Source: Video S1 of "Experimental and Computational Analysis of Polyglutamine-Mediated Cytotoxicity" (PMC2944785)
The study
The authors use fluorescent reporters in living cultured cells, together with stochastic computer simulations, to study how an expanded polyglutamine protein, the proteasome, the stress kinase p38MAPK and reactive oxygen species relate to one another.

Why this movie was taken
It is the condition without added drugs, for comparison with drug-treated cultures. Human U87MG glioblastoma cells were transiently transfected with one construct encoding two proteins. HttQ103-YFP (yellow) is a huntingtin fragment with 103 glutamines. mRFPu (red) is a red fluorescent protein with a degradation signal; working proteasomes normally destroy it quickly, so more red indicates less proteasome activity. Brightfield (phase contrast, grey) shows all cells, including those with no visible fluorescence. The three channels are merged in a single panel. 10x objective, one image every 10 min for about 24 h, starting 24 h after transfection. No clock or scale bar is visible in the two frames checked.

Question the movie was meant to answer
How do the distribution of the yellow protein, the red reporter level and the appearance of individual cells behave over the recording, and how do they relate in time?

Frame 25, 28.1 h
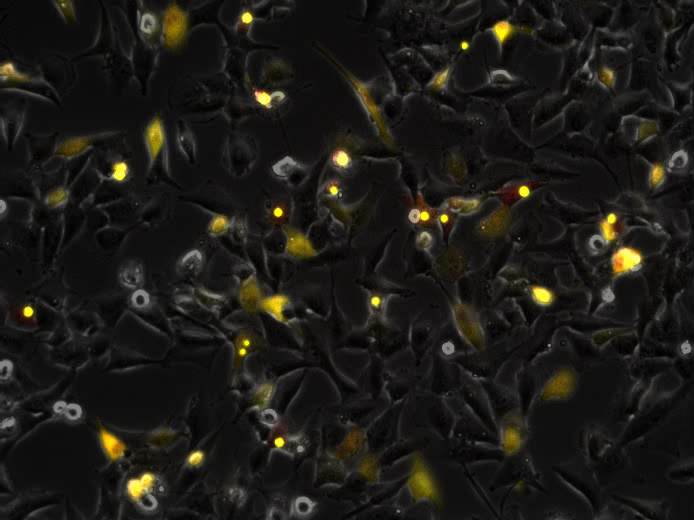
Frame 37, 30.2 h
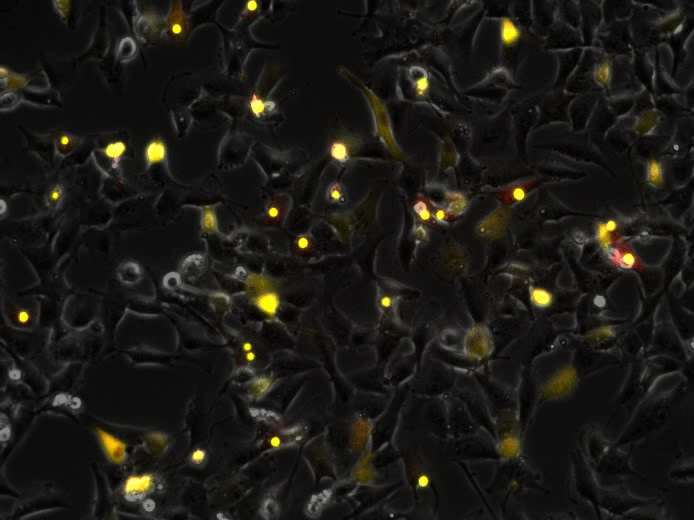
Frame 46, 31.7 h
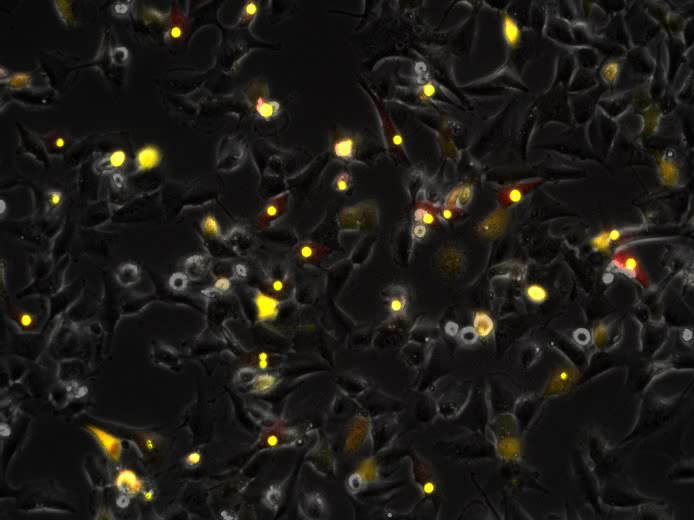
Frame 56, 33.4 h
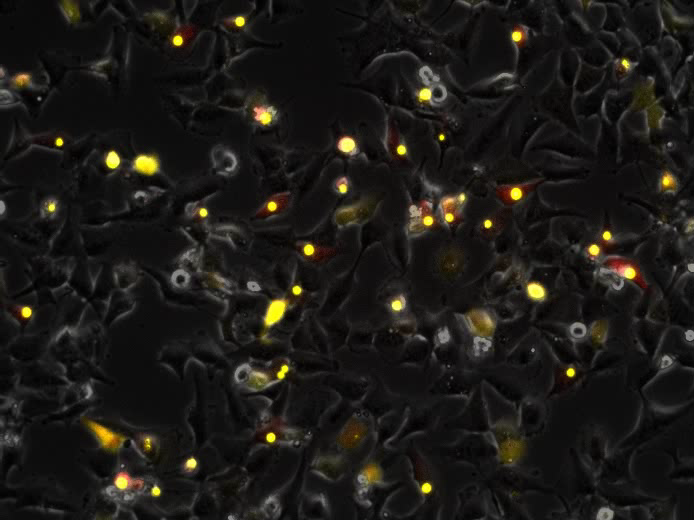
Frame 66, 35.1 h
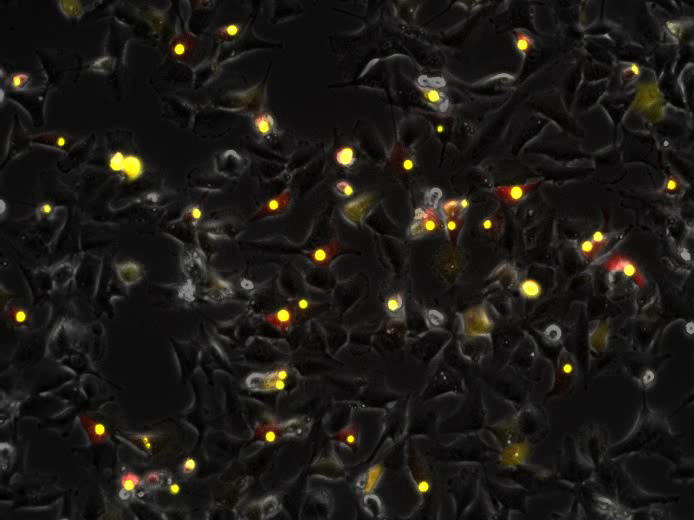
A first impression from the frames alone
MRFPu climbs for 15-20 h after inclusion formation in some cells only, with no jump at collapse. Frames and notes: during collapse the reporter is mostly unmasked rather than newly made. In some converters it then climbs about two- to fivefold, while other converters and one persistently diffuse cell stay nearly flat. Known: mRFPu normally turns over through the proteasome. Inference: cells split into two states after collapse, one with slowly failing or saturated degradation and one that copes. Continued synthesis from the same construct is an alternative. The slow lag argues against the inclusion instantly choking proteasomes.

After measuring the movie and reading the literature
Red reporter keeps rising in some inclusion-bearing cells
After a cell packs its mutant huntingtin into a clump, its red "protein-disposal" reporter at least doubled over the following 6 to 22 hours in 7 of 23 cells and stayed about level in 8; most clump-free cells in the same field (14 of 16) also turned redder, so the movie does not show that the clump puts cells into a special failing state.

The tests that would settle the cause could not be run: there is no stable red protein, no short-polyglutamine movie and no raw channel, and I did not match diffuse cells for expression. What follows separates what is seen from what is inferred.

Seen: after huntingtin collapses into an inclusion, the red reporter diverges between cells. In Video S2, the same field as S1 without brightfield, 7 of 23 curated cells at least doubled, 5 rose 1.4-1.93-fold, 8 stayed within 0.75-1.33 and 3 fell to about 0.7. The spindle cell collapses at frames 20-21 and gains 2.8-fold over almost 20 h. Peak and summed red rise together, and large inclusions can sit in nearly red-free cells, so rounding and bloom are poor explanations. There is usually no jump at collapse: after masking equal areas, red has median 0.90 of its earlier level, below 0.9 in 9 of 20 cells and above 1.1 in 3 (p=0.04). This modest fall agrees with the paper's "momentary recovery" and speaks against instant choking.

Not shown: two states. Folds form a continuum, though 23 cells cannot exclude two groups. A rise also does not need an inclusion: 14 of 16 diffuse cells gain red, with a higher median relative rate. Continued synthesis from the shared message is therefore my preferred inference, at about 55%.

Several measurements oppose it. Five of 23 converters climb faster in absolute units than any diffuse cell. The diffuse-cell red-yellow correlation (0.86) is inflated by a shared area, and the red/yellow ratio itself rises in 14 of 16. Inclusion growth predicts red gain inconsistently (rho 0.41, p=0.055; 0.58; 0.14). Graded loss of clearance in some cells remains a serious rival.

The spread recurs in both treated fields measured, proteasome inhibitor and BSO; there is no second untreated field, and SKF was not quantified.

The paper's Fig 2B plots one untreated cell that is flat after its inclusion, Fig 3B plots means that level off, and the model mean keeps rising (Fig 5C). It does not show the spread between untreated cells. Mitra 2009, the likeliest prior report, could not be read. What remains is a useful qualification of Fig 2B, of a familiar kind: cell-to-cell variability in a transiently transfected reporter.

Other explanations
1. Graded, cell-specific loss of proteasome function, not caused by the inclusion (about 25%, may coexist). For: red/yellow rises in 14 of 16 diffuse cells; five converters out-climb all diffuse cells; larger rises with PI. Against: no stable red control, so maturation or yellow loss could give the same drift.
2. Two discrete states after collapse, failing and coping (about 12%). For: folds 0.7 to over 4. Against: no gap in 23 folds; diffuse cells rise as well. With n=23 two states cannot be excluded.
3. The inclusion instantly chokes proteasomes (about 3%). Against: in 17 of 20 cells red did not rise by more than 10% at collapse; 3 of 20 did.
4. Optical artefact in the clean climbers: bleed-through, bloom, compaction, neighbours (about 5%). Against: checks. For: crowded cells in the central cluster gave contaminated rises and were excluded.

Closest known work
Nearest opened: PMC2944785 (source paper). Same cells and reporter; one flat single-cell trace and population means. Left as new: 7 of 23 untreated cells at least double after collapse, unlike the plotted cell.
PMC4179678 (review, opened): says aggregate formation correlates with UPS recovery (citing Mitra 2009) and that huntingtin fragments do not choke the proteasome (citing Hipp 2012). Agrees with the dip and the missing jump; no long single-cell traces in the passages read.
PMC2640959 (Mitra 2009): not in the open collection, so not read; it may already show such traces.
PMC2662425 and PMC2950841: titles and openings only; GFPu absent in R6/2 neurons, and stochastic variability in inclusion formation.

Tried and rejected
The unmasked pre/post comparison exaggerated the dip, so an equal mask was used. How long the dip lasts could not be resolved: the minimum fell at the edge of the window. Automatic folds included crowded, dying or fused cells, so a set was curated by montage; in the automatic set of 25 isolated cells, 8 exceeded 1.5-fold at 8.5 h and the median was 1.13. Collapse time was corrected by eye for tracks 7, 8 and 19. Early red, inclusion size, collapse time and pre-collapse slope did not significantly predict climb (rho 0.08, 0.27, -0.29, 0.36). PI gave no tracks at G>200 and was repeated at 120. Inclusion area is a saturated, crude proxy for huntingtin amount.

